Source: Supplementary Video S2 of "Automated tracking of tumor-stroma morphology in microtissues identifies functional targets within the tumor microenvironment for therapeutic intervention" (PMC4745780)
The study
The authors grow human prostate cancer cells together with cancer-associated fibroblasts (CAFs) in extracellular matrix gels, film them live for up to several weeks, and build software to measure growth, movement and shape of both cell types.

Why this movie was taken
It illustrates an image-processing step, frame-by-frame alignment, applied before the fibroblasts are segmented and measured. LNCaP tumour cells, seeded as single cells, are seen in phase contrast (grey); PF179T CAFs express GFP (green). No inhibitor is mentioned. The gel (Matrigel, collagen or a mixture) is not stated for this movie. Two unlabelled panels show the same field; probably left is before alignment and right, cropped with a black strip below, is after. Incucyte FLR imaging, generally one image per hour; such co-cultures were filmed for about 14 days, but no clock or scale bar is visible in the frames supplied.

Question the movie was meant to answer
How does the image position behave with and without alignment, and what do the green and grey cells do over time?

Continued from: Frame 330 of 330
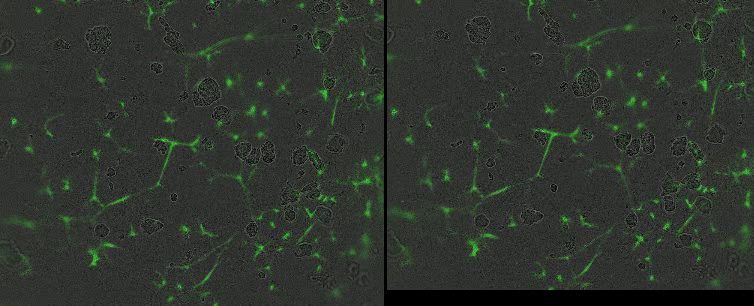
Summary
CAFs act as the matrix-gripping stroma, while LNCaP cells stay nearly in place and build colonies. At the usual hourly rate, 330 frames span about 14 days. Both populations begin as scattered, rounded cells (frame 1). CAFs become ragged by frame 17, one of them probably dividing, and send out processes from frames 25 to 60, probably through actin-driven protrusion held by integrins, then branch by frame 80. Some travel: one CAF crosses about three body lengths by frame 126. Most, however, exchange arms from nearly fixed positions. From about frame 243 some link end to end into strands, but about a hundred separate CAF outlines remain at frame 330, so there is no single network.

LNCaP cells found colonies by dividing: single cells become attached pairs at frames 86 to 88 and 95 to 97, while another breaks up at about 60 to 64. Lobed, granular colonies follow by frame 161 and keep enlarging. Two touching colonies lose the notch between them over about frames 290 to 312 and round up, probably through E-cadherin adhesion and cortical tension. One CAF loses its GFP within a single frame (275 to 276), probably by dying.

The whole field shrinks by about 20% in each direction. The early part is probably mostly passive gel settling; the late part is more plausibly CAF-driven.

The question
The movie answers this largely. Without alignment the field jitters by about 2 pixels per frame and jumps by up to a rounded-cell diameter (frame 18); alignment cuts the typical jitter about fourfold. It fails twice, at frames 22 and 286, where it replaces a downward jump with a step of its own. It also cannot correct focus changes (81, 85, 93, 102, 109, 171), haze or gel deformation.

The cells' fates are clear in outline: CAFs spread, reshape, sometimes migrate and connect (60, 126, 271, 330), while LNCaP cells divide and their colonies enlarge in place (88, 161, 271, 330). True cell contacts, later divisions and exact growth rates are unresolved. A closer film of the same field, apparently the study's mixed Matrigel and collagen culture, supports the divisions and the death; the panel identities are inferred.

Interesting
First, the shrinkage decelerates, pauses and resumes: about 4% by frame 17, 9 to 10% by 60, almost none over 80 to 110, then slowly again, with steps near the haze events at 116, 212 and 286. The start is fastest while CAFs are round, and the Matrigel culture with rounded CAFs shrinks early too, so spreading CAFs need not be the cause. Late on, that culture expands while this one tightens. Fibroblast contractions deform collagen over long distances in other work [PMC6478854]. Confidence is fairly high for the shrinkage and moderate for its causes. Embedded beads, CAF-free gels and myosin inhibition would test this.

Second, a CAF pushes a thin process past a neighbour and then fills it (frames 174 to 212), and strands later join end to end. Aligned matrix may guide CAFs, whose pull could reinforce it. Confidence is fairly high for the extension but low for guidance. Collagen reflection imaging, two-colour CAFs and laser cutting of strands would help.

Third, two LNCaP colonies merge and round up while three crowded neighbours keep their boundaries to frame 330. Adhesion, matrix between them or different depths could decide this. Confidence is fairly high for the outlines but low for the cause. Confocal imaging with E-cadherin and laminin staining, plus E-cadherin blockade, would distinguish these.

